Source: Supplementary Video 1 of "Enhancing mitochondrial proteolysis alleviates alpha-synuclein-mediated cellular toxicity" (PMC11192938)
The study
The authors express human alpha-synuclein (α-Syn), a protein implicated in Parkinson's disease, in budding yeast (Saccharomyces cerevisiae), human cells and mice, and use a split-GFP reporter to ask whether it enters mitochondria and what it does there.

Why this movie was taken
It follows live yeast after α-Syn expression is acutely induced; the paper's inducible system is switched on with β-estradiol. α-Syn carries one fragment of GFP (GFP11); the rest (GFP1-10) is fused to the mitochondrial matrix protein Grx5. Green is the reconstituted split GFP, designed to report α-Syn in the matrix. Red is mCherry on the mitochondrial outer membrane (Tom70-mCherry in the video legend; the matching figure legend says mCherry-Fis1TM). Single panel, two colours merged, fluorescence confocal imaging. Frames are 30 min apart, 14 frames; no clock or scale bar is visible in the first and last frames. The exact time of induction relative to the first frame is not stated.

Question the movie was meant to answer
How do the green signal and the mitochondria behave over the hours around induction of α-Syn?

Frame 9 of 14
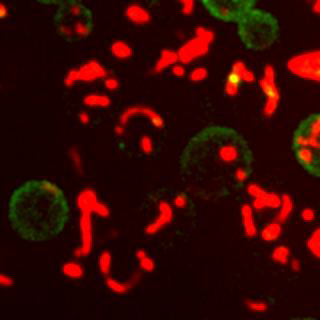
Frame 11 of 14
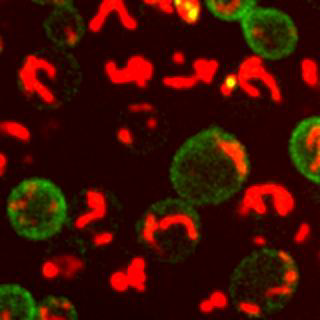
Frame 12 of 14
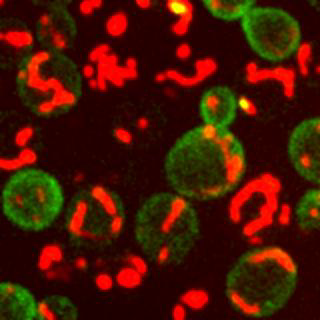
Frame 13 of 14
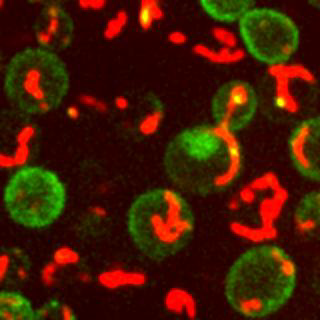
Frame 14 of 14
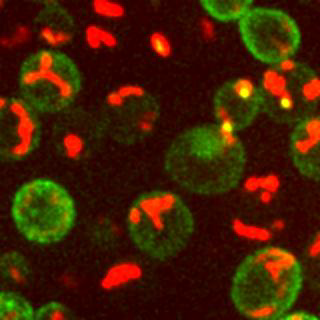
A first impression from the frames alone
Reporter moves from the cell rim into a broad soft patch near the bud neck, away from mCherry. Seen: in frame 12 the mother has a clear rim and slightly stronger haze toward the neck. In frame 13 the rim dims and a broad, soft-edged patch dominates the region near the neck. In frame 14 the patch is smaller and fainter. The mitochondrion lies beside it, not under it. Other strongly labelled cells show no comparable patch. Known: the yeast nucleus moves to the neck before division, and α-Syn can enter nuclei in other systems. Inference: the patch could be cell-cycle-linked nuclear accumulation, a loose cytoplasmic inclusion, or cytoplasm squeezed beside a vacuole. None of these is predicted for a matrix reporter.

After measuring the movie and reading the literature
Synuclein reporter floods a nucleus-sized patch, once
In one dividing yeast cell, a green reporter meant to light up only inside mitochondria dims at the cell edge and appears within 30 minutes as a broad patch, about the size of a nucleus but not shown to be one, beside the mitochondria and near the growing bud.

What the patch is could not be tested: there is no nuclear or vacuole marker and no z-stack, and it happened in one cell. What follows separates the seen from the guessed.

The green reporter should shine only where α-synuclein meets Grx5-GFP1-10 in the mitochondrial matrix. Several induced cells instead show a green edge and haze away from mCherry. One large mother does something more. Up to frame 12 she looks like her neighbours: bright edge, dark vacuole-like interior, slightly brighter cytoplasm toward a small bud. Thirty minutes later a broad patch dominates the neck side. Its smoothed green jumps from 88 to 197, then falls to 130; in frames 3-11 it never exceeded 66. It is the strongest broad off-mitochondrial feature in the movie, by a modest margin. It is unsaturated and has almost no mCherry. Her edge falls from 84 to 52, partly recovering to 68, and her bud's from 128 to 91, while 5 of 5 comparison cells brighten. The observation stands, with one correction: the patch fades but does not shrink (27.5 and 27.2 px).

It is 0.37 of the cell's diameter and sits near the neck, the size and place of a yeast nucleus before division. I favour nuclear accumulation of reporter joined outside mitochondria, at about 45%. A loose α-synuclein inclusion follows at about 30%. A projection artefact is possible: stacks were projected for some images, background rises in these frames and the fitted outline is about 10% shorter at frame 13. Normal neighbours and the two-frame persistence argue against it.

Several facts cut against my reading. The patch is flattened and uneven. The bud has no matching patch. Fresh matrix-like puncta appear at the same time, so a complete import block is unlikely. The CCCP movie shows no patch. The same mother budded in frames 3-5 without one, though she was dimmer. Total signal does not prove transfer from the edge.

The paper does not report it. Fig. 3h shows this field only to 3 h, and the analysis measures green inside mitochondria. The three other movies use different strains or conditions, so their 0 of 3 is not a matched test.

The nearest known result I opened is that unimported matrix precursors become diffusely nuclear in yeast (PMC7993989). Perivacuolar α-synuclein accumulations are also known in mutants (PMC12514572). If nuclear, this is a new case of a known fate. A nuclear-envelope marker, a vacuole dye, stacks every few minutes and an inert GFP11 control would decide. What is firm is narrower: in this movie, the reporter also glows outside mitochondria.

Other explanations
1. Loose perivacuolar or membrane-associated α-Syn inclusion (about 30%). For: large perivacuolar accumulations when α-Syn is lost from the membrane (PMC12514572, in mutants), vesicle clusters (PMC4014446); rim dims; uneven texture. Against: about 2.3 µm and soft, fades in 30 min without condensing.
2. Projection or focus: overlying cell, out-of-plane bud, tangential cortex (about 15%). For: Methods describe z-stacks and maximum projection for some images; background rises 5, 9, 15; fitted outline is about 10% shorter at frame 13. Against: no second rim or separate mCherry, same place in the mother for two frames, 5 of 5 neighbours show no similar change.
3. Cytoplasm squeezed between vacuole and neck (about 8%). For: frame 12 is already brighter on the neck side. Against: displacement alone is not expected to concentrate signal, and the patch (about 190) is brighter than the surrounding cytoplasm and edge. Thickness in a projection could weaken this argument.
4. Bleed-through, saturation, rescaling (about 2%): red is near background, no saturation, neighbours brighten.

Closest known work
Nearest, opened in parts: PMC7993989. Same: GFP-tagged matrix precursors become diffusely nuclear in yeast with FCCP, Tom40 depletion or age (nuclear class 6.4% of 523 proteins), then are degraded. Differs: nuclear markers used, no α-Syn, no split GFP. What would be left as new: α-Syn joined to a matrix protein, and abrupt onset in a budding cell, seen in 1 cell and not proved nuclear.
PMC12514572 (opened in parts): α-Syn-GFP at bud sites then plasma membrane; cytosolic mislocalisation and large perivacuolar accumulations in vps34/vps15 mutants. Explains the rim; precedent for the inclusion rival. Differs: mutants.
PMC4014446 (opened in parts): α-Syn inclusions as vesicle clusters; foci.
PMC3263534 (opened in parts): α-Syn at the plasma membrane in budding yeast; fission-yeast aggregates outside the nucleus.
PMC13182270 (keyword passages): review; α-Syn at TOM impairs import; no nuclear α-Syn case in passages seen.
PMC10068336, PMC6851186: not opened, abstract openings only; precursor granules in the cytosol, and split-GFP α-Syn in mitochondria with mention of reported nuclear α-Syn.

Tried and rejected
A first interior/rim ratio was contaminated by mitochondrial halo (above 2 in frames 2, 3, 8); replaced by wider masks and a per-angle ridge. In a check a red >60 mask hid part of the patch and the positive control failed; at red >110 it succeeds (191). Signal conservation is indecisive because fitted areas differ. Budding as sole trigger was rejected by the same mother's first budding, with the caveat of dimmer label. Whether other equally bright budded cells lack the patch cannot be settled: most bright neighbours are unbudded or cut by the field.

